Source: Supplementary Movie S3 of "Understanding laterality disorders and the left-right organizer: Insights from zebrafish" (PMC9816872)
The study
A review of human left-right laterality disorders and of what zebrafish embryos have taught about the left-right organizer. In zebrafish this is Kupffer's vesicle (KV), a transient fluid-filled cavity in the tailbud, lined by a single layer of epithelial cells that each project a cilium into the lumen.

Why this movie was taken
It illustrates a method for looking at the fluid inside KV. Fluorescent microspheres were injected into a live wild-type embryo at the 6-somite stage. The brightfield channel (grey) shows the KV lumen; the fluorescent channel (white spots on black) shows the microspheres. The movie opens in brightfield and ends in fluorescence, with a red ring drawn on the fluorescent view; the ring is not explained but probably marks the KV outline. Dorsal view, anterior at the top. Frame interval, playback speed and scale are not stated.

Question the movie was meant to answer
Do the microspheres in the KV lumen move, and if so, how, and is it the same in every region of the lumen?

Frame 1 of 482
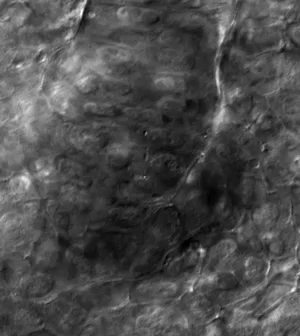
Kupffer's vesicle (KV) sits in the tailbud at the posterior end of the notochord, and the embryo uses it to tell left from right. Its epithelial cells pump fluid into a closed lumen, and each projects a motile cilium. From other zebrafish work, these cilia are tilted and rotate, driving a net counterclockwise flow in dorsal view. Ciliated cells are packed more densely anteriorly, so flow there is stronger and runs leftward. Cells on the left are thought to respond with calcium signals and loss of *dand5* mRNA, which frees Nodal signalling on that side. Microspheres injected into the lumen have no motility of their own, so beyond Brownian jitter their paths should report cilia-driven flow and how it varies by region.

In this frame the tailbud is densely cellular, and I cannot make out an open lumen or any beads. Anteriorly, flattened cells elongated across the midline lie between two sharp tissue borders, probably notochord precursors intercalating into a stack. Farther back, one border bends toward the midline among rounder tailbud cells. The focal plane therefore probably lies in tissue dorsal to KV, so the missing cavity does not mean the vesicle has failed to inflate. Cilia are not resolved, and a single frame says nothing about flow.

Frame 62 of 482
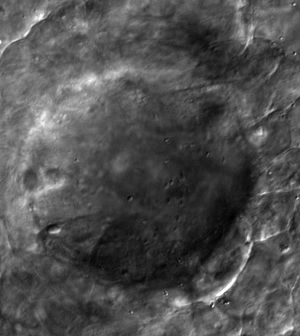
Kupffer's vesicle already holds an inflated, fluid-filled lumen, which comes into view as the focus drops through the notochord and tailbud cells. This supports the earlier reading that the first plane lay dorsal to it; the cavity did not form during this interval. Its broad, rounded outline fits a sealed epithelium under fluid pressure. From other zebrafish work, CFTR moves chloride into the lumen and water follows, giving cilia space to drive flow. Along the posterior right margin, lining cells appear as a curved band between the lumen and the surrounding tissue.

Small refractile particles, probably the injected microspheres, now lie in the lumen, many in its central and right-hand parts. Similar specks outside may be beads that missed the cavity or tissue granules. Once the focus settles, at about frame 52, the fluid is already carrying some of them: beads right of centre step anteriorly frame by frame, and two on the left drift posteriorly. At least one posterior bead stays in place, perhaps stuck. Opposite movement on the two sides fits counterclockwise circulation, but few beads are in focus for only about ten frames, so regional speed cannot yet be judged.

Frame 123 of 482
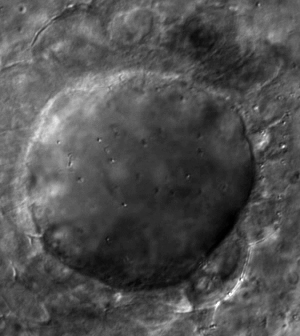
Fluid inside Kupffer's vesicle is carrying the microspheres while its wall stays still. As the focus reaches a clearer cross-section early in the interval, the epithelium shows as a smooth, closed boundary. After that the lumen keeps its size and shape, so I see no swelling.

The luminal beads keep changing arrangement, whereas specks among the surrounding cells and along the curved tissue border at the posterior right hold their places. That contrast rules out embryo drift and argues for movement of the fluid itself, with Brownian jitter contributing. Followed frame by frame, beads in the anterior part run leftward, those on the left move posteriorly, those in the posterior part step rightward and anteriorly, and those on the right move anteriorly. Nearly every clearly moving bead turns the same way, so the circulation is counterclockwise, as known from other work and probably driven by tilted, rotating cilia that I cannot resolve here. Away from the centre, the anterior beads move about a third faster than the posterior ones. That is only a first hint of uneven flow, because few posterior beads are in focus and beads at different depths are compared.

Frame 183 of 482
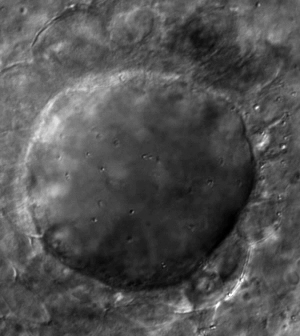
Fluid in Kupffer's vesicle turns as a single vortex, because beads in different quadrants move in directions that fit one loop. On the left, beads travel posteriorly and then bend toward the midline. In the posterior half they step rightward, those on the right move anteriorly, and anterior beads run leftward. This confirms the counterclockwise reading, since jitter alone would not give such ordered turning.

Beads near the centre creep, as expected of the middle of any vortex, so slow central fluid says nothing about cilia. The useful comparison is between anterior and posterior beads away from the centre, and there the anterior ones move nearly twice as fast on average. That fits the denser anterior cilia known from other work, although fewer beads are in focus posteriorly and their depth is uncontrolled. The epithelial boundary is unchanged, so neither swelling nor wall movement accounts for the motion.

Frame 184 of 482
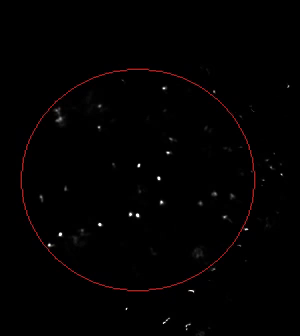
Nothing biological need have changed here: the view switches to fluorescence, so Kupffer's vesicle is now seen only through its injected microspheres. The ring closely follows the epithelial boundary seen just before, supporting its reading as the KV outline. Many beads lie within it, spread from near the centre to close to the wall, so they can sample both slow central and faster peripheral fluid. Sharp and blurred beads probably lie at different depths.

Signal also lies outside the ring, mostly to the right and posteriorly, including where fixed specks sat in the right-hand tissue. At least some of those specks are therefore probably microspheres that missed or leaked from the lumen, rather than tissue granules, and they can serve as a stationary reference.

Bead positions cannot be matched across the switch, since the two recordings may not be continuous. Short tails do not show flow direction, because beads outside look elongated too. The counterclockwise reading is neither strengthened nor weakened.

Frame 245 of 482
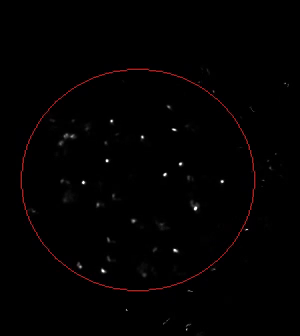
Fluid in Kupffer's vesicle is circulating counterclockwise, and the isolated beads now let me follow parts of the loop bead by bead. Several beads just right of the centre, including a pair that starts close together posterior to it, move rightward or anteriorly in successive short steps, and the leading ones bend leftward once anterior. Beads on the left move posteriorly and then toward the midline. Beads outside the ring stay put, so the fluid moves relative to the tissue. This strengthens the single-vortex reading and fits drive by tilted, rotating cilia, which remain unseen.

Because beads near the ring's middle still travel anteriorly, the slow turning point lies to its left, and also slightly anterior, by about a tenth of the vesicle radius each way. Away from this core, anterior beads move on average over one and a half times as fast as posterior ones; several more than double their steps as they swing leftward under the anterior wall. Posterior beads mostly travel no faster than those near the core, though a few are quick. That favours stronger anterior flow, as denser anterior cilia would produce. Dimming and blurring probably reflect beads changing depth, not leaving the lumen.

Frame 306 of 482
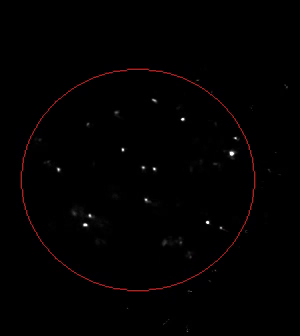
The cilia-driven vortex in Kupffer's vesicle is uneven: fluid speeds up as it enters the anterior half. A pair of beads that began just right of centre gives clear evidence. Both moved anteriorly in short steps, then bent leftward in the anterior half, where their fastest steps were at least twice the earlier ones. By contrast, most posterior beads keep moving right and anteriorly in short steps, although several lie as close to the wall or closer. Distance from the wall alone therefore does not explain the difference. Taken over all beads away from the centre, anterior ones travel about one and a half times as fast as posterior ones.

The pattern fits the denser anterior cilia known from other work, though bead depth is uncontrolled. Near the centre, one bead creeps anteriorly and leftward while a neighbour behind it edges rightward and anteriorly, so the quiet turning point lies between them, left of and slightly anterior to the centre.

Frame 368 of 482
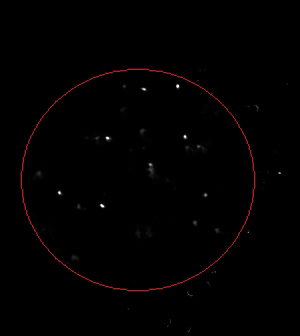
Kupffer's vesicle keeps its counterclockwise vortex turning, and the fluid inside shears rather than rotating as a rigid body. Two beads side by side near the centre travel anteriorly, then arc leftward together; both sweep a similar angle round the core, roughly 120–150°, the outer one taking longer steps on its wider path. Another bead farther out, starting posterior to centre, moves rightward and then anteriorly but sweeps only about 80° in the same time. The inner fluid therefore turns more often than the outer.

That outer bead's steps stay about equal into the anterior half, and over this interval anterior and posterior beads away from the centre average the same speed. Single beads still race leftward and posteriorly along the anterior left side at about twice that average. The anterior advantage seen earlier is thus not constant in every sample, perhaps because different depths are in focus.

Short, oppositely directed steps around the slow core place its turning point left of centre and slightly anterior. On the right posterior side, one bead near the wall barely moves. It is probably stuck to the epithelium or cilia, and an adherent bead does not report slow flow.

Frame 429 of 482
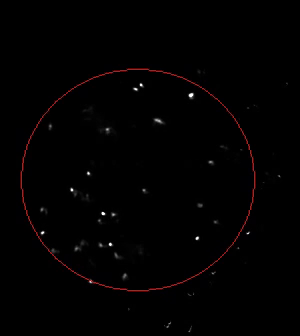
Kupffer's vesicle continues to drive one counterclockwise vortex, with its slow core still left of centre and slightly anterior. The clearest bead starts near the left margin, moves posteriorly, then bends toward the midline in fairly even steps. Two beads near the centre travel anteriorly, then arc leftward, their steps lengthening by half or more before levelling off. Those later steps roughly match the left-hand bead's, although the pair lies nearer the vesicle's centre. Other anterior beads sweep leftward about half as fast again as the posterior ones on average, and the excess persists near the wall. That favours faster anterior flow, as denser anterior cilia would predict, but bead depth is uncontrolled and slow beads near the left posterior wall widen the gap.

More beads appear in the left posterior part. Many are passing through toward the midline, so this probably reflects slower transit and beads entering focus rather than trapping. A few close to the left wall creep, perhaps through drag or adhesion.

On the right posterior side, one bead hardly shifts for much of the interval, strengthening the idea that some there are adherent and should not be used to measure flow.

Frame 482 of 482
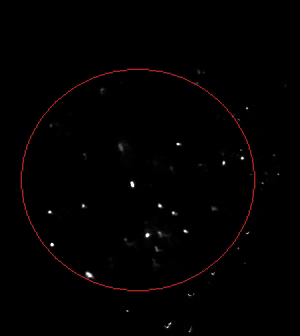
Kupffer's vesicle is still driving one counterclockwise vortex as the movie ends, with stationary beads outside its outline as the reference. A bead left of centre travels posteriorly; another, posterior to the core, crosses rightward and then turns anteriorly, and several on the right move anteriorly. Just left of the centre one bead creeps rightward while another ahead of it drifts leftward, so the slow core lies between them, still left of and slightly anterior to the centre.

Near the wall, motion is uneven. One bead in the left posterior part creeps along the wall, and another at the margin hardly shifts, as wall drag or adhesion would produce. On the right posterior side, a different bead creeps rightward and then anteriorly, so not every slow bead there is adherent. Anteriorly, two beads start side by side near the wall, and the one farther from it runs leftward nearly three times as fast, so speed varies steeply even within that region, through wall drag or depth.

The microspheres therefore move directionally and at different speeds across the lumen. Away from the centre, anterior beads again average about one and a half times the posterior speed, which fits the denser anterior cilia known from other work.

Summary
Kupffer's vesicle is a closed, fluid-filled epithelial cavity. From other zebrafish work, its tilted, rotating cilia drive a directional flow that left-side cells read to break symmetry. At frame 1 the focus probably lay in dorsal tissue. By frame 62 it had dropped into a lumen that was already inflated and already carrying beads, and by frame 123 the lumen was in clear cross-section. The wall then kept its shape while beads moved and specks in the surrounding tissue stayed still, so fluid flow, not swelling or drift, carried the beads. Through frame 183 nearly all moving beads fitted one counterclockwise vortex.

At frame 184 the view switched to fluorescence. Through frame 482, beads moved posteriorly on the left, rightward in the posterior half, anteriorly on the right and leftward in the anterior half, around a slow core lying left of and slightly anterior to the centre. Cilia, calcium and gene expression were not visible, so the cause of the flow and the embryo's response to it come from other work. Without a frame interval, times are frame numbers only.

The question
The movie answers this well for direction and for relative speed. Luminal beads move in an ordered counterclockwise loop rather than by jitter alone. Frames 76–183 already show it, and frames 184–482, with isolated beads and stationary ones outside the vesicle, show it best.

Motion is not uniform. Beads near the core creep, those about halfway out or a little farther are fastest, and those close to the wall slow again; a few hardly move (306–482). The inner fluid also completes more turns than the outer. Away from the centre, anterior beads travel about 1.4–1.6 times as fast as posterior ones over the fluorescent part, in four of its five intervals but not in frames 306–368. This agrees with the faster anterior flow measured in other embryos [PMC10361723] and with a model in which clustered anterior cilia give about 40% more speed [PMC4980428]. Bead depth was uncontrolled, and absolute speeds cannot be given.

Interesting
1. The slow core stayed about a tenth of the vesicle radius left of centre and a tenth to a fifth anterior throughout frames 184–482. The anterior offset matches earlier work, where the vortex centre is displaced anteriorly [PMC4980428]; the leftward one could reflect uneven cilia placement or vesicle shape. I am fairly sure of both offsets in this embryo. Mapping cilia and flow together in several embryos would test the cause.

2. Some posterior near-wall beads barely moved, while a similar one on the right crept along. This could mean adhesion to epithelium or cilia, or slow fluid near the wall. I am fairly sure of the slowness but not its cause. Leaving the slowest beads out hardly changes the anterior–posterior difference. Comparing coated, non-sticky beads with standard ones while imaging labelled cilia would separate these.

3. Luminal beads dimmed, blurred and sharpened as they travelled. They may be carried dorsally and ventrally, making the vortex three-dimensional. Confidence is low, since diffusion or focus shifts could contribute. Fast volumetric imaging, compared with embryos whose cilia are immotile, would test it.

